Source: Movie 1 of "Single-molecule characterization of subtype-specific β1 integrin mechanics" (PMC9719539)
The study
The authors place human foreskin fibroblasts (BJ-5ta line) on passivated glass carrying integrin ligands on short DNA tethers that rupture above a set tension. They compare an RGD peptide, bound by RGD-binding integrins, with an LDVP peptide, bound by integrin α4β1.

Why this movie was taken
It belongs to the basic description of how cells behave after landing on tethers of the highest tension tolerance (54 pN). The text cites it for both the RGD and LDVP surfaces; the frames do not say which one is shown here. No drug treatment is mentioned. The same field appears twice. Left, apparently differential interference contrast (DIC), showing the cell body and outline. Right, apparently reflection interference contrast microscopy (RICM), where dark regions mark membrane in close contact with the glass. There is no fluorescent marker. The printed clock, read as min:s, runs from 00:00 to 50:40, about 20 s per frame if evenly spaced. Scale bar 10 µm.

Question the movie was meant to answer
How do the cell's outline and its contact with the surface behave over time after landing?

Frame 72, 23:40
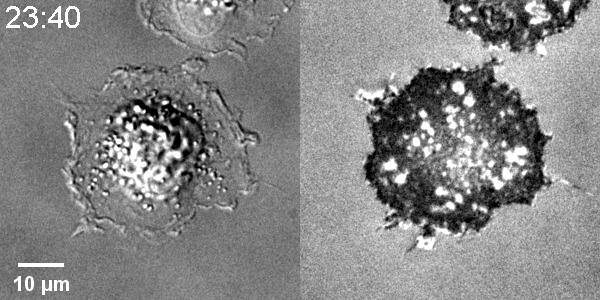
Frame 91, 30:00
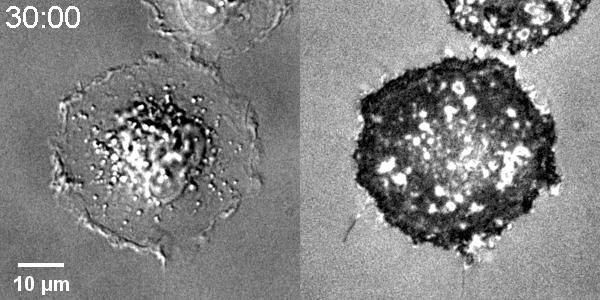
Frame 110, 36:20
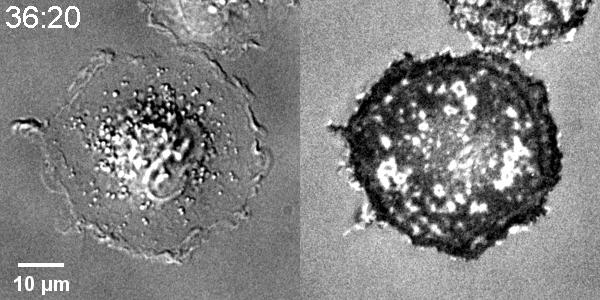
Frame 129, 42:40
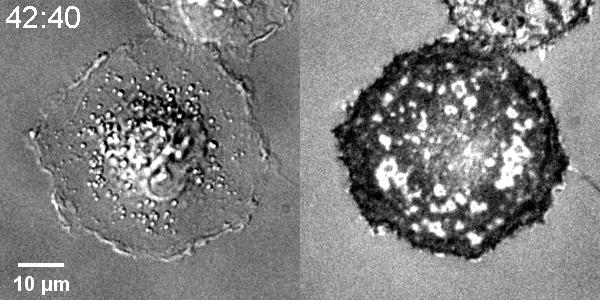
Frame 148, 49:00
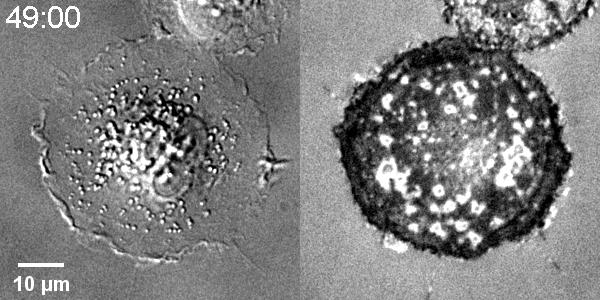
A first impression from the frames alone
Large pockets stay fixed to the glass for about 25 minutes or more beneath a moving, spreading cell. The same lateral clusters and neighbour-side pocket can be recognised from about 23:00 to the end at nearly constant positions, while the margin advances, organelles disperse and the dome flattens. Structures carried by actin retrograde flow should drift inward. Fixed position implies an anchor in the substrate or in stationary surrounding adhesions. On rupture-type tethers, one possibility (inference) is that a patch stripped of ligand cannot rebind and becomes a permanent low-adhesion site, so the cell would be writing a map of spent ligand under itself. The background describes irreversible tether rupture but nothing about such contact maps.

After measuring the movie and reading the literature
Gaps beneath a spreading cell stay in place
In one filmed fibroblast spreading over glass that carries DNA-tethered ligand, raised gaps open under the cell in areas that were already in close contact, and most then stay within about a quarter of a micrometre for 25 minutes while the rim advances; why they stay put was not tested.

What could not be tested comes first: no movie shows trapped fluid, bond positions or rupture under pockets on 54 pN LDVP tethers. The cause of the fixity is therefore inference.

The observation holds in the one cell measured. In the interference half, 4 of 4 pocket patches, including the neighbour-side one, stay within 1 pixel (0.22 µm) from about 21 min to 50 min. Over 25 min, 73 of 83 pocket-containing windows match, with median displacement 0.24 µm and median radial motion 0.02 µm; a synthetic shift was recovered. In the DIC half 30 of 83 match, and the footprint nearly doubles. The pockets arise where the cell already lay for a median of 10 min, about 5 µm behind the edge, then grow and merge. Of 32 present at frame 61, 1 had closed by the end.

Some measurements are weaker. Ten of 83 windows do not match, 17 of 50 blob tracks move 1 µm or more, and the 6 longest tracks move 0.91-1.70 µm, probably because blobs grow and merge. Fine texture correlates at only 0.47-0.58 over 20 min. Stage drift was not measured independently.

One of 4 other movies clearly repeats it: in Movie 4 pockets hold for about 20 min on LDVP, then 21 of 41 close by 90 min after RGD tether is added. In Movie 5 the LDVP cell is a weak repeat and the RGD cell is not.

Ligand stripping is not supported, though not excluded. Rupture on LDVP-54pN is reported as rare beside about 1500 tethers/µm²; one supplementary gallery shows local hot spots. In one LDVP-33pN cell, rupture is not enriched under bright patches, with a wide null. DNase removal of tethers does lift the membrane, so stripping could make a gap in principle.

The simpler account is that a gap need not move with actin. In one published LDVP cell the pockets are holes in actin with little α4, so surrounding bonded membrane may set their outline. Added DNA does not label beneath one cell, which fits a sealed cleft but does not prove fluid. The nearest paper opened describes water blisters in adhered vesicles that fuse and finally drain; what is left as new is pinned, growing pockets in a living cell.

Figures 4, 6, 8, 9 and several supplementary figures, including Supplementary Figs 2 and 6, were not viewed. The figures that were viewed picture the pockets without comment.

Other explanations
(a) Ligand-stripped patches (about 12%). The direct test, rupture signal under pockets on LDVP-54pN, is not available. Against: rupture on LDVP-54pN is called rare (Fig. 5h) and is low per cell (Fig. 3c) beside about 1500 tethers/µm². In 1 LDVP-33pN cell (Movie 5) cumulative rupture is not enriched under bright patches: 74.8 against shift null 68.8 (95% 42.5-108.5); fraction 0.35 against 0.38. That null is wide and the data are display-scaled, so it fails to support rather than excludes. In Movie 4, 21 of 41 pocket sites darken by about 90 min, but added RGD, contraction and some edge retreat confound this. Bright patches exist on VCAM (Fig. 1b); fixity there is unknown. For: few pockets close in the main movie; DNase removal of tethers brightens the inner membrane in Movie 2; the gallery captioned LDVP-54pN in Supplementary Fig. 4b has patches at the 250/µm² colour limit.
(b) Pre-existing coating defects (about 12%). For: fixed to glass. Against: median 10 min of prior footprint before pocket, growth and merging. The surface was not imaged before landing.
(c) Organelles or nucleus near the membrane (about 8%). Against: DIC granules move while pockets do not.
(d) Loss of cortex or an actin-free membrane domain that bulges (about 13%). For: actin holes in Fig. 7b. Order of events unknown.
(e) Display or focus artefact: unlikely; the pattern persists over many frames and a neighbouring cell has pockets.

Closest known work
PMC10656516 (opened, passages), 'Patterning and dynamics of membrane adhesion under hydraulic stress': vesicles adhered by biotin-neutravidin or DNA linkers form water blisters inside a pristine contact, which fuse, collapse and ripen, and finally drain. Same: raised pockets opening within an already adhered zone and merging. Different: mobile linkers, osmotic shock, no cell; here one living cell on ligand tethered to glass, pockets growing over about 30 min with few closures. Left as new: the pinned position and net growth in a living cell, n = 1 plus a partial repeat.
Abstract only: PMC8445475, microlumen coarsening theory; PMC10787898, HeLa de-adhesion by interference reflection; PMC3206032, travelling ventral actin waves; PMC5109487, integrin tension outside focal adhesions.
Source PMC9719539 (opened): pictures pockets, does not describe them in what was read.

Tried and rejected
Background drift registration: static pattern too weak (correlation 0.29). Blob-centroid tracking: 17 of 50 tracks moved >=1 µm, attributed to growth and merging but not proved. First Movie 5 segmentation took nearly the whole panel as cell; its apparent rupture enrichment under pockets (59.8 against 38.9; fraction 0.68 against 0.32) favoured the ligand-stripping idea and was discarded for that reason of segmentation. With the corrected footprint there is no enrichment. Radial kymographs did not resolve inward arcs. Several literature searches returned nothing close.

